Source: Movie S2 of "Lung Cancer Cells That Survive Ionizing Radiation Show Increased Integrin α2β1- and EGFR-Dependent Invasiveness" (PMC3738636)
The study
The authors work with A549 human lung adenocarcinoma cells. A subclone (P cells) was given 10 Gy of ionizing radiation and the survivors were grown up as "IR cells". They compare the two in three-dimensional collagen type I gel and test what integrins, which are cell-surface receptors for the surrounding matrix, and growth factor signalling do in cell shape and movement.

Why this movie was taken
It is the knockdown half of a pair; Movie S1 is the control siRNA (against Azami Green). Here IR cells were transfected with siα2-2, an siRNA against the integrin α2 subunit. 24 h later they were moved to a "gel-sand" (cells between a lower and an upper collagen layer, so they move in about one plane) and kept 24 h before filming. Phase contrast, single panel, no fluorescent marker. Stated length 12 h; 1 s of video = 75 min; 301 frames, so about 2.4 min apart if they span 12 h (the methods give 5 min for time-lapse imaging generally). Field width 650 µm; no clock or scale bar visible in the first and last frames.

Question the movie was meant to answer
What shape do IR cells have, and how do they move in collagen, when integrin α2 is knocked down?

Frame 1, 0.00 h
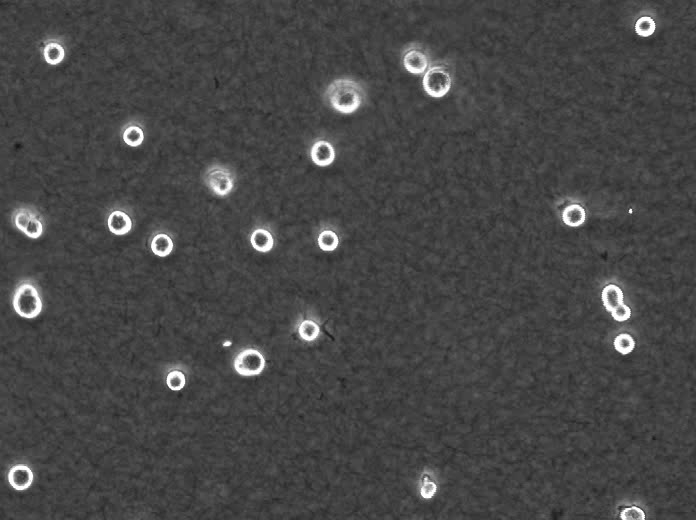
These are A549 lung carcinoma cells descended from survivors of 10 Gy, held between two layers of collagen I. Integrin α2 pairs with β1 to form α2β1, a major receptor for fibrillar collagen. Its extracellular part binds the fibril, while talin and other adaptors link its tail to actin, so a cell can anchor a protrusion, pull on the matrix and transmit force to move. The siRNA lowers α2, and the movie asks what shape and movement remain when that link is weakened.

About 48 h after transfection and 24 h after embedding, nearly all the cells are round. Each is a compact body roughly 20–25 µm across with a bright phase halo, as expected of a thick, unspread cell, and long processes are almost absent. A day is usually ample for adherent cells to extend in collagen, so this probably reflects poor anchorage rather than recent seeding, though poor health could also round them and a still frame cannot exclude that. One cell has thin, dark branched lines beside it, either slender protrusions or bundled collagen. A few cells touch in pairs, which may be recent divisions or chance neighbours. Motility, blebbing and knockdown level cannot be judged yet.

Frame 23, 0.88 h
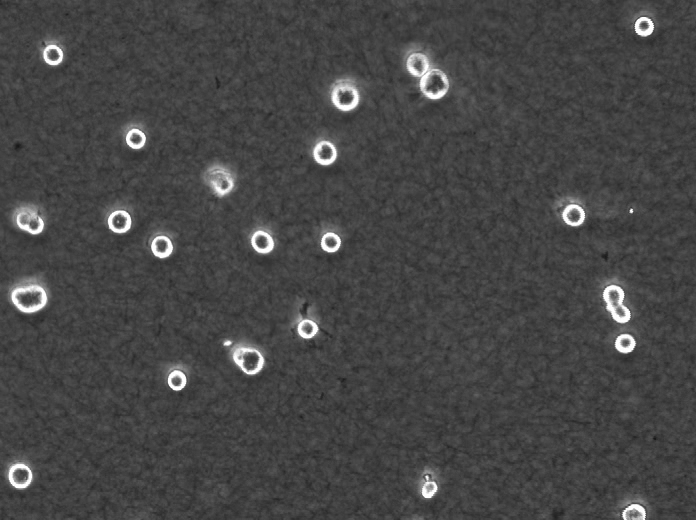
The cells are active but not travelling. Over almost an hour nearly every body stays within a few micrometres of its starting place, while several change shape. That argues against general death and fits actomyosin cortices that still contract without enough grip on collagen to pull the cell forward, though an hour is short and weak anchorage remains an inference.

The cell with thin dark branches extends the one on its side and then shows another at a different angle, while the first fades and its body barely moves. This makes protrusions likelier than fixed collagen bundles: actin can still push out, but the extensions do not yet draw the cell along.

A large neighbour bulges at one side, perhaps where the cortex yields to internal pressure. Another large body turns its long axis by roughly a right angle and becomes slightly indented, so it could be two cells rotating together or one nearing division. In a touching pair, the two lobes become more equal, but no separation is visible.

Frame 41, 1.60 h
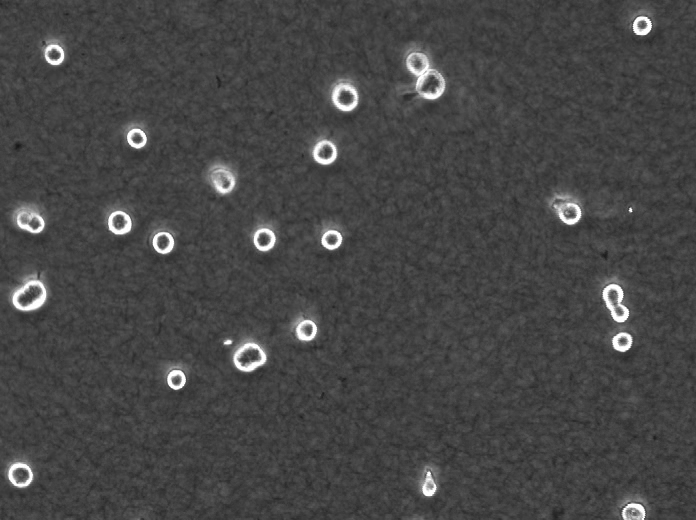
The cells keep making protrusions but rarely hold them. The cell with dark branches loses them within about 15 min, around 1.1 h, while its body stays put. That sudden loss argues against permanent collagen bundles, though fibres pulled taut and then released could look similar.

Elsewhere, the larger cell of the upper touching pair has kept a dark process on its outer side since about 1.1 h, and its body has shifted roughly 4 µm toward it. An isolated cell far from the others produces an irregular protrusion late in the interval and shifts a similar distance that way. Some grip on collagen therefore probably remains, through residual α2β1 or other receptors, but it yields only small steps.

One large body turns its long axis again and gains a thin process. The bulging cell reabsorbs its bulge, rounds, then broadens, so its cortex is still actively remodelling. No division is visible.

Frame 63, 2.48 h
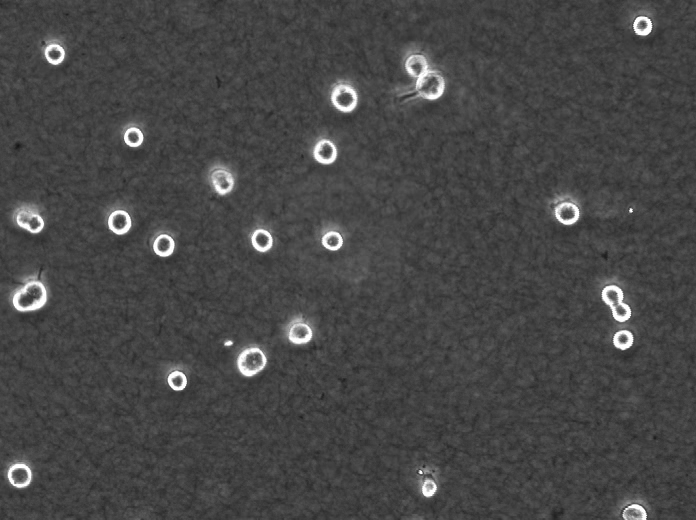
The cells still form extensions without turning them into sustained travel. The larger cell of the upper pair lengthens its dark process, now two parallel lines, yet its body hardly moves. If it is pulling on collagen, the grip is probably too weak, or the neighbour and gel resist too much, for the body to follow. The isolated cell shows the opposite outcome: its irregular protrusion collapses between about 1.76 and 1.88 h, leaving a rounder body, and only a small ruffle returns by 2.48 h.

The largest displacements are about 5–6 µm, in the large cell that bulged earlier, which rounds up, and in its smaller neighbour, the cell that lost its dark branches, which becomes broad and flatter on one side. Most others move 3 µm or less, so motility is low but not abolished.

A small tapered cell loses its tail by 1.76 h, leaving a bright fragment and dark specks beside a rounded body. This could be a torn tail or shed pieces of a dying cell. The large two-lobed body becomes more indented but does not separate, and it keeps its thin process in place, so at least one extension does hold.

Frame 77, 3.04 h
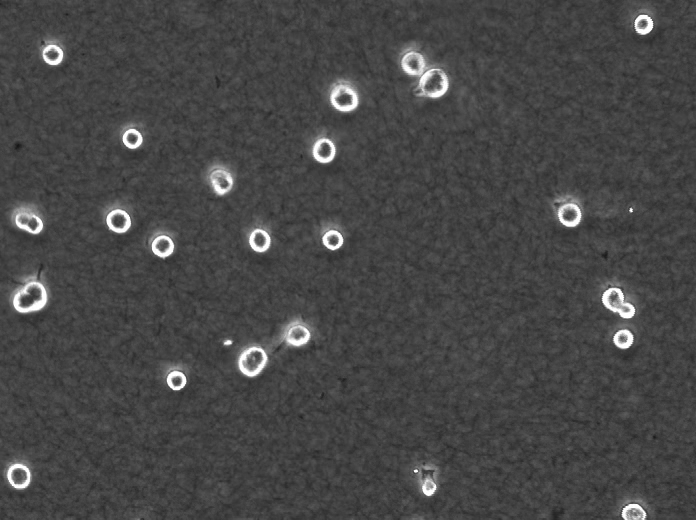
The cells still reach out and let go, and this time the letting go is clearest. The larger cell of the upper pair withdraws its long double process from about 2.7 h, leaving a short stub by 3.04 h. Its body ends about 4 µm away from that side, and its neighbour shifts a similar distance the other way, so the two bodies part slightly. A cell holding firm collagen should be drawn toward its process, so the adhesion probably failed, although active retraction would look similar.

The broad cell does the reverse, sending a thin process toward its large neighbour from about 2.96 h as that neighbour elongates. Whether they touch is unclear.

On the far side, the dumbbell pair draws closer after 2.84 h and its lobes become unequal again. This could be cells sliding over each other, or one contractile cell shifting cytoplasm; division looks less likely.

The small tapered cell forms a new dark fan-shaped extension where its tail was, which weakens my earlier suggestion that it was dying.

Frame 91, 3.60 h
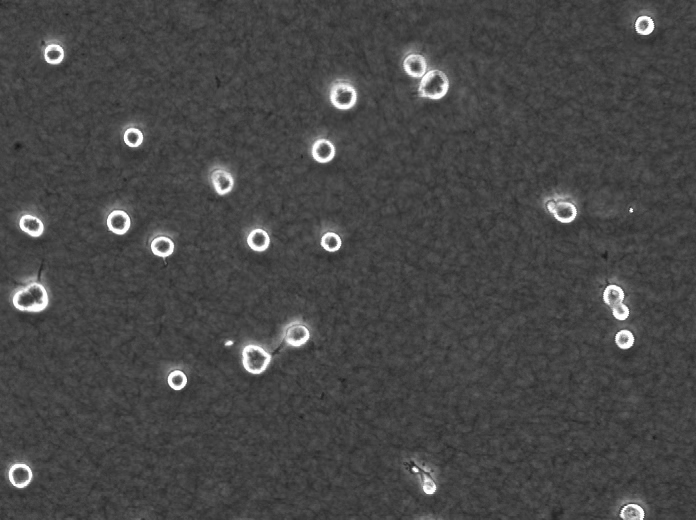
Some cells now gain a little ground on the side where they protrude, so traction on collagen is weakened but probably not absent. The isolated cell creeps about 5–6 µm toward its ruffled side. Between 3.52 and 3.60 h a rounded lobe swells there, fast enough to suggest a bleb or cytoplasm pushed into the protrusion by cortical contraction. Whether the lobe will anchor is still open.

The large neighbour of the broad cell shifts about 4 µm toward it and becomes pointed where the dark process meets it, while the broad cell stays put. This makes contact likelier, with tension through the process or the fibres between them, though the neighbour could be extending by itself.

The small tapered cell turns its fan into a branched process that reaches the bright fragment of its lost tail by about 3.3 h. The two now look continuous, so the fragment is probably being recaptured, or it never fully separated. The far-side dumbbell's smaller lobe swings around the larger one, supporting two attached cells. A different two-lobed body near the large lobed cell smooths into an oval, so it may be a single cell.

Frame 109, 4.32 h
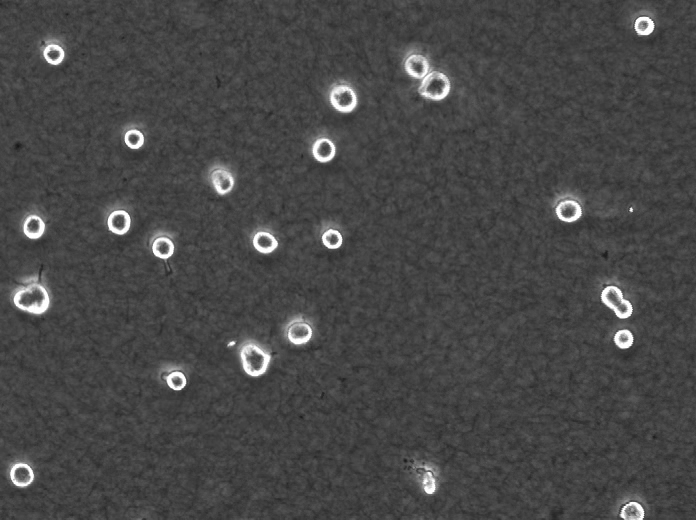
The cells again fail to keep what they extend, even where a small advance seemed under way. The isolated cell reabsorbs its swollen lobe by about 3.84 h and rounds up slightly back from that side, so the lobe behaved like an unanchored bleb and the earlier gain was not consolidated.

The process between the broad cell and its large neighbour opens a gap on the broad cell's side near 3.84 h, while its base stays at the neighbour's pointed corner until only a stub remains at 4.32 h. It therefore probably belonged to the neighbour, not to the broad cell as I said earlier, and any contact did not last.

The small tapered cell's process carries a bright swelling where it met the old tail fragment. The swelling grows from about 4 to 9–10 µm, as if cytoplasm flows into it, then process and swelling recoil into the body within minutes around 4.3 h. Dark specks stay behind where the tip had been, perhaps membrane torn off where it still gripped collagen.

One rounded cell becomes oval and shifts about 6 µm from roughly 4 h, with no visible process. Cortical contraction with little adhesion could do this, but so could gel movement nearby.

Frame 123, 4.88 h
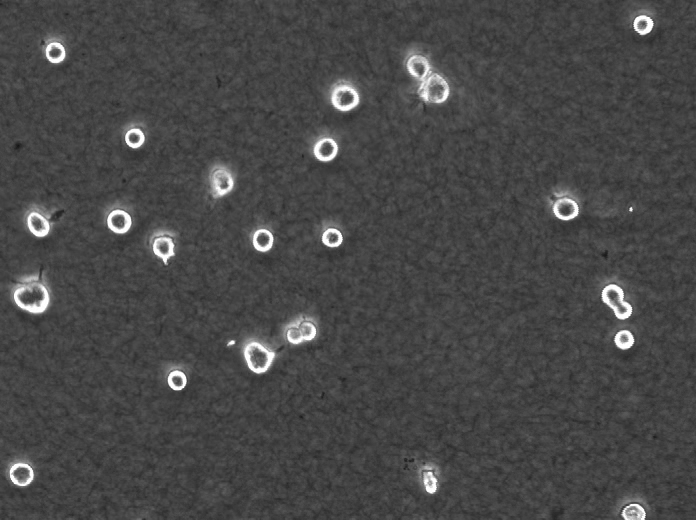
The cells remain healthy enough to divide: the broad cell beside the large pointed neighbour probably completes cytokinesis here. It is a single oval at 4.32 h, narrows at its middle by 4.60 h, and by 4.68 h is two similar, smaller round bodies that stay in contact. The speed and near-equal split fit an actomyosin ring closing a furrow; chromosomes cannot be seen, so two overlapping cells moving apart remains a weaker alternative. This is the same cell that bore dark branches in the first hour. It lost them about 3.5 h before the furrow, probably too early for mitotic rounding alone. General ill health is now a poorer explanation for the roundness of the others.

One cell near the large lobed body starts a small dark process around 4.40 h, broadens it, and shifts about 4–5 µm toward it, so some traction probably remains. A nearby cell does the opposite: its double process persists to 4.80 h, then shrinks to a short spike by 4.88 h as the body turns angular, suggesting sudden release with contraction while the body stays put.

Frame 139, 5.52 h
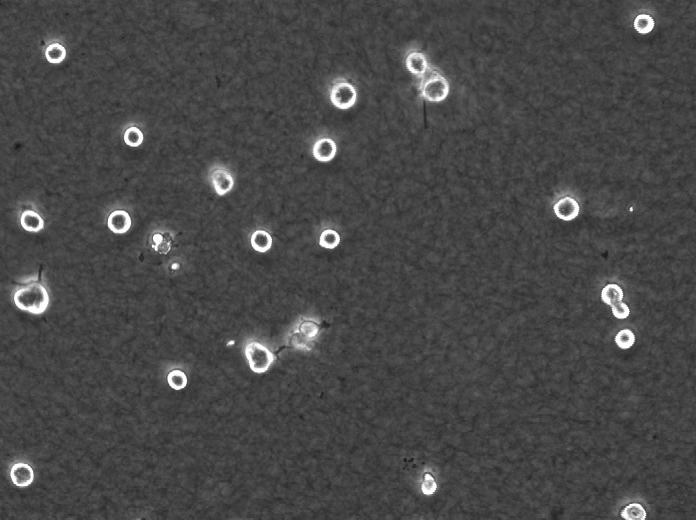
One cell dies here, probably by apoptosis. The cell that had shrunk to an angular body with a spike erupts into chains of dark blebs by 5.00 h, breaks into lobes by 5.08 h, and is a cluster of small bodies with a separate fragment by 5.52 h. Caspase-driven contraction of the cortex would fit this speed; its cause is unknown, although loss of integrin survival signals is possible. Its retraction at 4.88 h, which I read as simple release, was therefore probably the start of death.

Its neighbour near the large lobed body thins its process, then loses it between 5.40 and 5.52 h as the body shifts about 6 µm away, cancelling its earlier gain and suggesting a grip that failed under tension.

The presumed daughters lose their bright rims after 5.32 h and put out dark processes, as in post-mitotic spreading, so some adhesion to collagen probably remains. The larger cell of the upper pair grows a straight process of roughly 25 µm, yet its body stays put.

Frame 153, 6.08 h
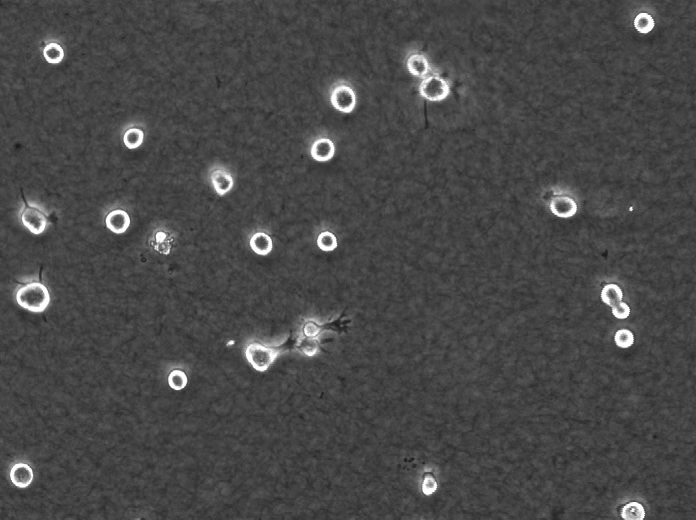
The strongest protrusion so far comes from the presumed daughters and their large neighbour, so actin-driven spreading clearly survives the knockdown. One daughter's process grows steadily into a branched fan roughly 25–30 µm long, while its body hardly moves. Its sister gathers from a flattened, blurred shape into a rounder body, shifted about 10 µm toward the side where it has a smaller process, so some traction is likely. The large neighbour tapers into a widening fan that reaches them, also without travelling. Residual α2β1, other receptors or uneven siRNA uptake could supply this grip.

The cell near the large lobed body, which had lost its process, loses its bright rim by 5.80 h and sends out a thin process, then a broader one on another side. The isolated cell elongates from 6.00 h and puts out a new ruffle, advancing only about 3 µm.

In the dying cell, the detached fragment loses its brightness abruptly between 6.00 and 6.08 h, probably by membrane rupture, though drifting out of focus is possible.

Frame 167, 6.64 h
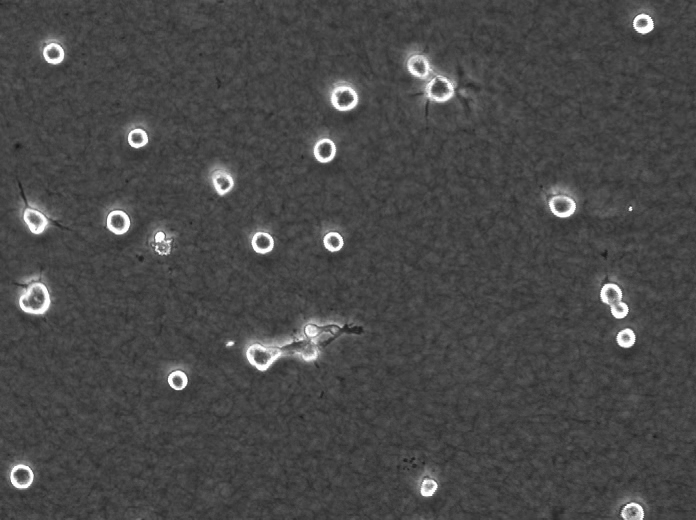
The cells that protrude now seem to put their extensions under tension, but only one gains much ground. The presumed daughter's branched fan narrows from about 6.28 h into one strand, whose dark tip lies roughly 10 µm farther out. The sister's short dark process, separate until then, meets that front, so the two daughters probably share it. Side branches fold back while the front keeps a grip, yet the first daughter's round body stays behind.

The cell near the large lobed body likewise turns its broader extensions into two long, thin processes and narrows, but barely moves. Pulling in opposing directions could hold it there.

The larger cell of the upper pair shifts about 5 µm away from its partner, toward its outer processes, and becomes angular, so some traction survives. The isolated cell shows the usual failure: its ruffle lengthens into a process by 6.44 h, thins, and is almost gone by 6.64 h, with little net advance.

One round cell drifts about 6 µm without a visible process; weakly adhesive movement or local gel displacement could explain this.

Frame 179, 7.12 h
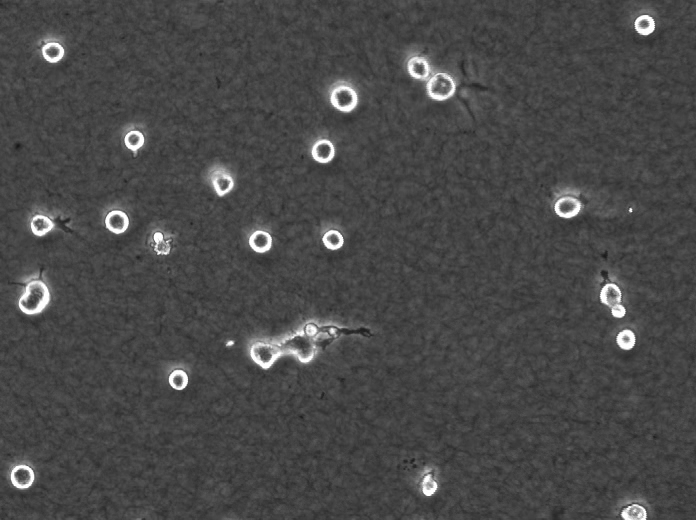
The cells now show what a one-sided release does. The cell near the large lobed body loses one of its two opposed processes by about 6.9 h, while the other thickens and branches. Its body then rounds and shifts about 7–8 µm toward the surviving process. This supports my suggestion that balanced pulling held it in place, and shows that some collagen traction survives the knockdown.

The presumed daughter's narrowed strand advances its tip another 6–7 µm, and the large neighbour follows by about 5 µm. A small bright swelling on the strand brightens ahead of the daughter's round body, and could be cytoplasm moving along it or a local bleb.

Elsewhere grip still fails. The isolated cell regrows a ruffle near 6.88 h, loses it by 7.04 h and shifts about 5 µm the other way. The larger cell of the upper pair drops one process and rounds up, yet keeps its outer processes and barely moves. The far-side dumbbell's larger lobe extends a thick process without moving.

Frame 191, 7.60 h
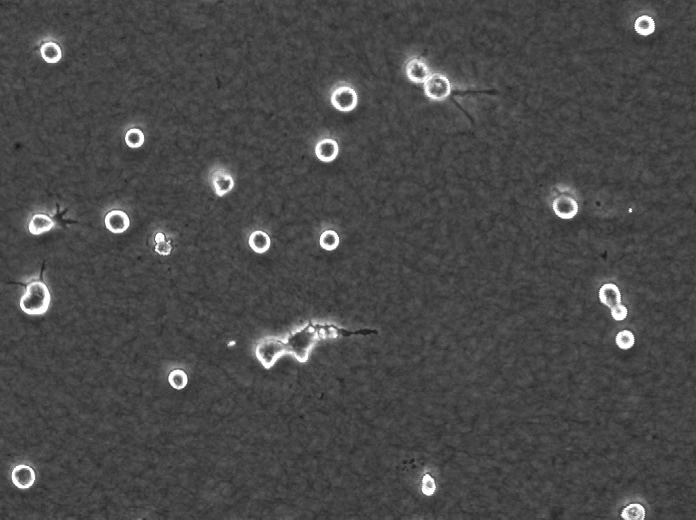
One of the presumed daughters begins to move its whole body, the first real translocation here. From about 7.2 h its round body shrinks from roughly 12 to 6 µm across while bright swellings enlarge ahead of it on the strand. The body is therefore probably squeezing forward in portions into its own leading process, pushed by rear contraction while the front grips collagen. The strand tip advances about 7 µm and the large neighbour follows a little. The sister stays behind and flattens.

Elsewhere traction starts and fails. The isolated cell sends out a dark process by 7.28 h and its body shifts roughly 4 µm toward it by 7.36 h. The process then shrinks, leaving a dark speck, and the body moves back by 7.60 h. The far-side dumbbell loses its thick process abruptly between 7.28 and 7.36 h, as after sudden release.

The larger cell of the upper pair straightens its processes, the longest to about 40 µm, yet shifts about 4 µm away from them, toward its partner. Long extension alone is therefore not enough for travel.

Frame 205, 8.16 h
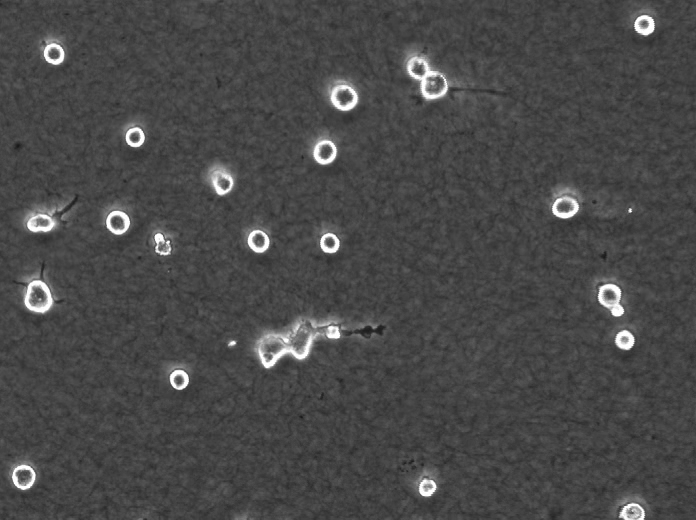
The presumed daughter completes its move: by about 7.9 h the row of swellings has gathered into one compact bright body, roughly 20 µm ahead of where its round body lay at 7.12 h. A thin trailing link still joins it to its flattened sister. This is the clearest traction so far, so even with α2 targeted a cell can pull its body along a gripped leading process. Residual α2β1 or other receptors could supply that grip. The tip gains another 7 µm while the large neighbour nearly stops.

Most cells still cycle between brief grip and release. The isolated cell repeats it closely: a small dark process appears near 7.88 h, the body widens and shifts about 4 µm that way by 7.96 h, then the process goes and the body returns by 8.16 h.

The larger cell of the upper pair loses its lower process by about 7.96 h, while the other lengthens by 10–15 µm. Its body still shifts 3–4 µm away from it. The cell near the large lobed body folds its branches into one process without advancing.

The dumbbell's smaller lobe shrinks as the larger rounds up, which reopens the one-cell reading, though overlap could explain it.

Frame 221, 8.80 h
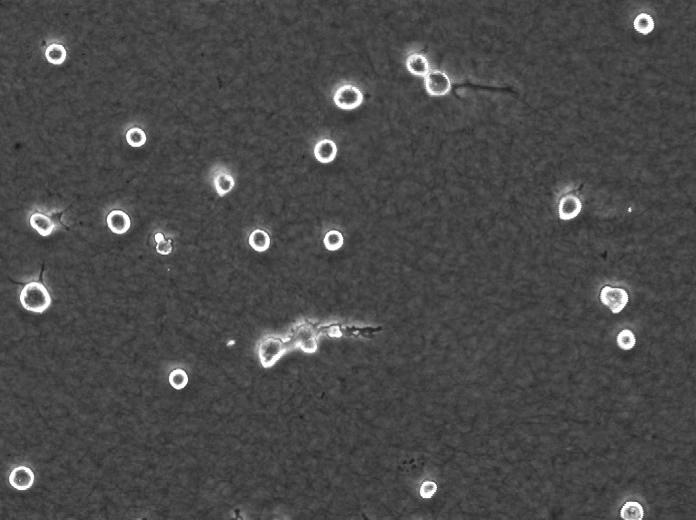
The cells that had built up tension lose grip on collagen abruptly. Between 8.68 and 8.80 h, the cell near the large lobed body loses most of its process and rounds slightly, while the lobed body loses its newest process, rounds up and shifts about 3 µm away from that side, again fitting a broken balance of pulls. It still keeps the thin process on its other side that it has held, with one brief fading, since the second hour. In the daughters' group, the strand gains roughly 8 µm, then recoils 10–12 µm in the same few minutes and becomes beaded. Such synchrony could be chance, but a small shared disturbance unloading weak adhesions is possible.

Traction is not lost everywhere. The larger cell of the upper pair thickens its long process and shifts about 3 µm toward it. The isolated cell advances about 5 µm by 8.5 h, slips partly back, and extends a new process. A cell that was outside the field pushes dark, branched tips in past its lower edge from about 8.3 h, so protrusive cells exist beyond this group.

The dumbbell's smaller lobe merges into the larger body, strengthening the one-cell reading, though one cell sliding over another remains possible.

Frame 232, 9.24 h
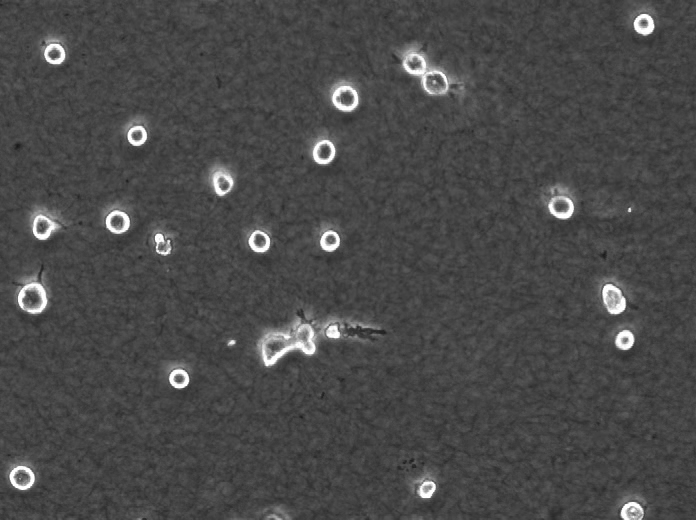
The upper pair's long protrusion on collagen now collapses, while a smaller one elsewhere yields real movement. The larger cell of that pair pulls in roughly two-thirds of its 60 µm process by 8.96 h, leaving a stub by 9.24 h, yet its body shifts back only about 2 µm. Tip release followed by contraction fits this best, suggesting the process carried little load. Its bright rim dims for a while, so it may flatten briefly.

The isolated cell completes something close to a crawling step. Its leading edge advances first, stretching the body while the rear stays put until about 9.08 h; the rear then follows, for a shift of about 6 µm, partly back over ground it had just crossed. Front grip can therefore sometimes outlast rear adhesion, despite the knockdown.

The daughter that moved now seems to part from its sister: the thin link behind its compact body fades and disappears by 9.24 h, as in rear detachment. Its leading strand regains about 5 µm, while the sister starts a new process. The cell at the lower edge draws back its branched tips and a rounded, blurred body crosses into view, probably at another depth in the gel. The dumbbell smooths into one oval, favouring the one-cell reading.

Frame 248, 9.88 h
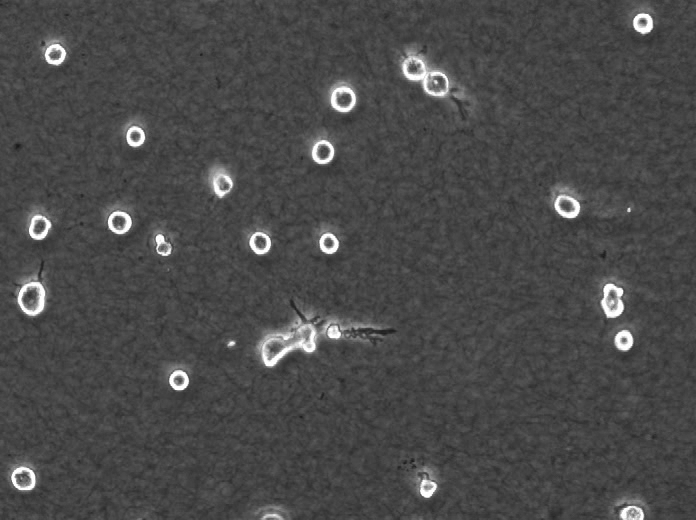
The cells again rebuild protrusions without turning them into travel. The larger cell of the upper pair first regrows a thin process along the old line. This shrinks sharply around 9.6 h as a second, forked branch some 45° away lengthens to 25–30 µm. Its actin machinery thus recovers within half an hour and tries another direction, yet its body stays put.

Loss of grip looks much as before. The cell near the large lobed body lengthens its process until about 9.56 h, then loses it by 9.88 h and shifts 3–4 µm away. The isolated cell stretches from 9.68 h and ends 5–6 µm back from where its crawling step had taken it, so that gain is lost.

The daughter that moved extends its leading tip by nearly 10 µm while its compact body stays fixed: it explores but no longer pulls itself forward. Its sister's newer process straightens and lengthens by about 14 µm.

The dumbbell becomes lobed again from about 9.56 h, so its smooth oval was not a settled state. Large cortical blebs, early division or two overlapping cells all remain possible.

